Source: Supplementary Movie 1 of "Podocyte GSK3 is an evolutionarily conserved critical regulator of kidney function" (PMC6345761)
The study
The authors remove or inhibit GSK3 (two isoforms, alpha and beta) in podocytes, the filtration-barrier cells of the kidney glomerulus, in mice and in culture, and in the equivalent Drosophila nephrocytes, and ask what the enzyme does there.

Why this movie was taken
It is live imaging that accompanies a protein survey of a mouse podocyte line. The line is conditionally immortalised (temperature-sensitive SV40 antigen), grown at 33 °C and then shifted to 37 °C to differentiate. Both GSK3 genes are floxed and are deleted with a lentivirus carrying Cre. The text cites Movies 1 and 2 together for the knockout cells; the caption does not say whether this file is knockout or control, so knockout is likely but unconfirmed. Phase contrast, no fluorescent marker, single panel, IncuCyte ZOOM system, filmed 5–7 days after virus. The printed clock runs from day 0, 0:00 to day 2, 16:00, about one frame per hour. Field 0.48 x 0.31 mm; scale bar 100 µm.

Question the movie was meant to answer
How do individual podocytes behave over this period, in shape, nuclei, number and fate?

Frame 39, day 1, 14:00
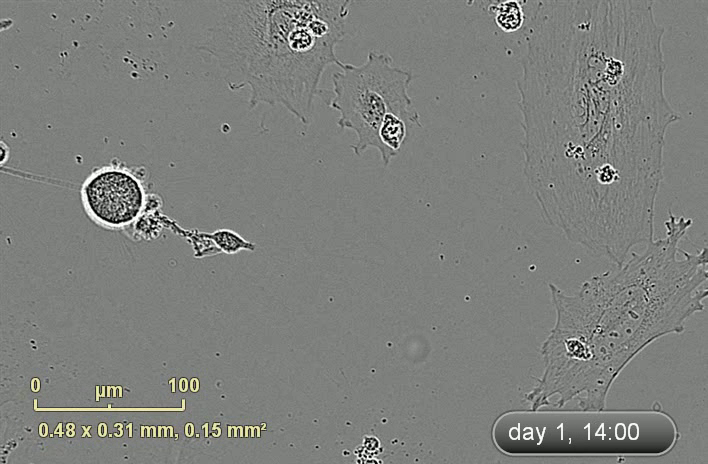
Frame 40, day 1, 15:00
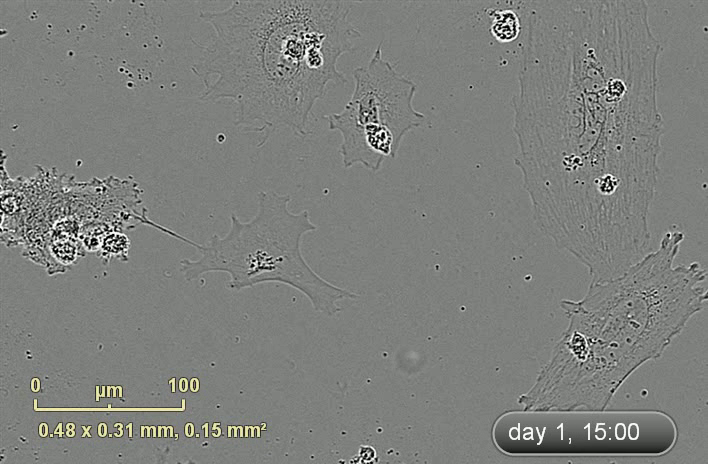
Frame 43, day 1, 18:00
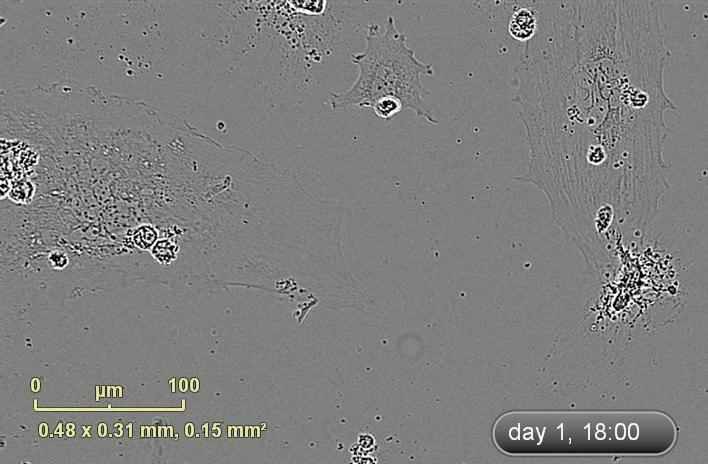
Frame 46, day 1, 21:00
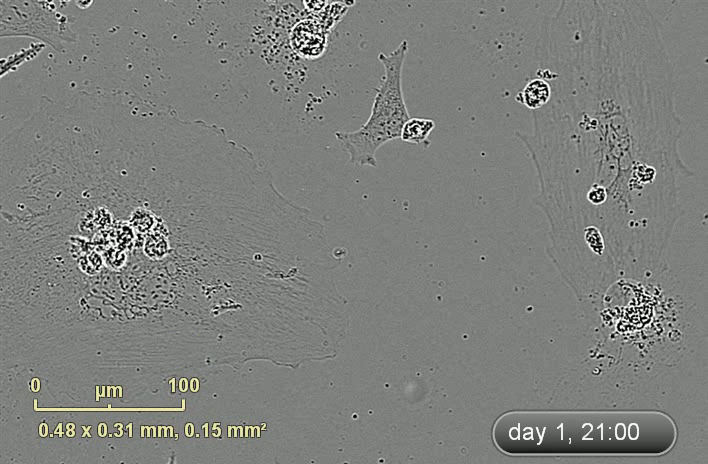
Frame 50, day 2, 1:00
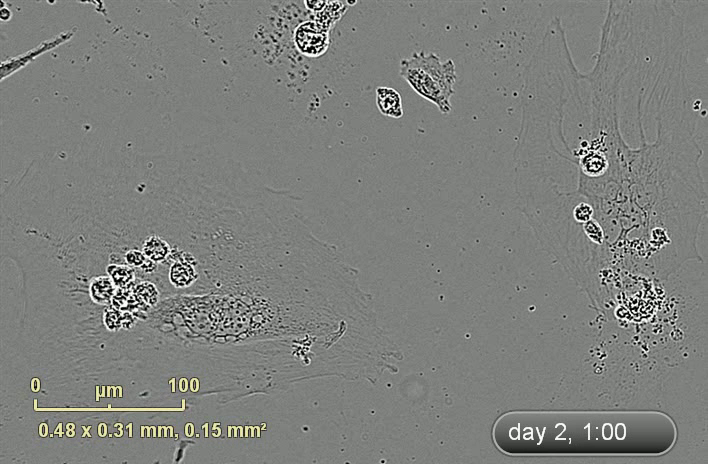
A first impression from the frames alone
No clear nucleus is readable for about seven hours, then scattered granules give way to a compact body with many small nucleoli. Seen: before rounding one outline holds about a dozen large nucleolus-like bodies. At 16:00-19:00 the re-spread cell is flat enough to show fine texture, yet has only dark granules scattered over a wide area. By 22:00-23:00 a compact region with many small bodies and pale scalloped compartments is present, and day 2 frames show separate lobes. Known: envelopes normally re-form soon after anaphase, and a failed mitosis can scatter chromosomes into many small nuclei. Inference: dispersed micronuclei may have been gathered together, perhaps by the centrosome or perinuclear actin. The slow gathering is a separate question from the rounding. Corpses and granular cytoplasm could have hidden an ordinary nucleus throughout.

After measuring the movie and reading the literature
Nucleus-sized patch returns early after failed division
In the one giant podocyte that balls up and re-flattens without dividing, a nucleus-sized patch of small dark bodies is already measurable three to four hours later, so the reported seven-hour gathering of scattered nuclear pieces is mostly a visibility effect, although some later tightening of the patch cannot be excluded.

The first reader proposed that the largest podocyte, after balling up and re-flattening, had no readable nucleus for about seven hours while scattered pieces were slowly gathered into a compact body. This is one event in one cell, without any DNA or envelope label; the test that would settle it cannot be run here.

The start and end points are right. Before rounding, one outline encloses roughly a dozen large nucleolus-like bodies. The outline fades at frame 38, the cell is a ball at 39, and it is flat again two to three hours later without having split. At frames 47–50 a compact scalloped body full of small dark bodies is plain, and by 58–61 it shows partitions.

The seven hours do not hold. Enlarged frames show a dense patch at frames 42–43, three to four hours after the ball, and a scalloped border at 44. Compared with the same number of bodies scattered at random, the patch stands above every random draw in six of six settings at both frames; frame 41 is marginal and cut by the image edge.

The gathering is less clear-cut. At the middle threshold the patch keeps its area (1494, 1668, 1461 and 1633 µm2 at frames 42, 43, 49 and 61) and a 1.25-fold spread would have been detected. What falls is the density of granules outside it. Against this, when faint bodies are counted the early patch is larger, about 1.4 times frame 49 and 1.6–1.7 times frame 47 at frame 43, and background correction does not remove it; and the area drops from frame 46 to 47 in six of six settings, although corpses partly cover 46. A modest tightening is therefore possible. It could be nuclei, nuclear shape or perinuclear granules.

The likeliest biology is ordinary for this system: mitosis without division, then a lobed nucleus or tight group of nuclei within a few hours, hidden at first by a thick granular cell, the image edge and corpses. The finer body pattern (26 small bodies before, 42–51 after) fits nucleoli dissolving and re-forming, but that is inference, and rim compartments look like vacuoles. In two smaller dividing cells, nuclei are readable in about two to three hours, so any true delay here is small. Movie 2 gives no clean repeat.

The paper reports failed cytokinesis and multinucleate cells from these movies, and Fig. 5d shows giant cells with many nucleolus-like bodies; Figs 6 and 8 add no timing. Multi-micronucleated podocytes and lobed nuclei after slippage are published.

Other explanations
1. Slow gathering of dispersed micronuclei over about seven hours: predicts no early patch and a falling area at all settings. Early patch present (f42, f43, 6 of 6 settings each); area falls only at the loose threshold and at f46–47. About 8%. 
2. Re-formed nuclei that tighten modestly (up to about 1.7x in area, loose threshold) as the cell settles: fits checks as well, not excluded, and is not the same as gathering scattered pieces; could equally be perinuclear granules closing in or nuclear shape change. About 25%, compatible with the best explanation. 
3. One ordinary nucleus and a non-mitotic retraction: the ball and the changed body pattern (26 to 42–51 small bodies) speak against; blurred views and organelles could mimic it. About 20%. 
4. Dark bodies are lysosomes or mitochondria and pale compartments are vacuoles: probably true of the rim compartments, which hold no dark bodies; unlikely for round bodies inside outlined lobes at f60–61. About 20%, overlaps with 3. 
5. Focus or stage artefact: steady tone and sharp neighbours. Under 3%.

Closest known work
Nearest opened: PMC6345761 (source): same cells, failed cytokinesis and multinucleation; lacks timing of nuclear re-formation. PMC11335204 (opened, passages): INF2 variants in renal lines and human podocytes give multi-micronucleation (up to over 40) after faulty mitosis, with time-lapse; same end-state, different cause; passages read do not describe gathering. PMC13672370 (opened, passages): mitotic slippage, unlike cytokinesis failure, gives deformed lobed nuclei in RPE-1; an ordinary route to the lobed body here. Not opened, abstracts only: PMC3624791, PMC10721156, PMC8016968, PMC5706520 (podocyte mitotic catastrophe), PMC9957731 (polyploid giant cancer cells). Left as new: only an unlabelled single-cell timing, which is not enough for a claim.

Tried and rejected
My first statement that the patch area shows no decline at any setting was withdrawn after the background-corrected sweep (an earlier version, a check, gave no output). Frames 38 and 40 rejected for size because corpses fill about half the patch; f44 and f45 low areas (760, 1243 µm2) put down to corpses. Large-scale nucleolus counts (sigma 2.8) uninterpretable after rounding. Search for other giant rounded cells gave one clear case, frame 39. Movie 2 candidates not readable. A large pale disc with granular rim at f47–49 and f57 was noted and not pursued.

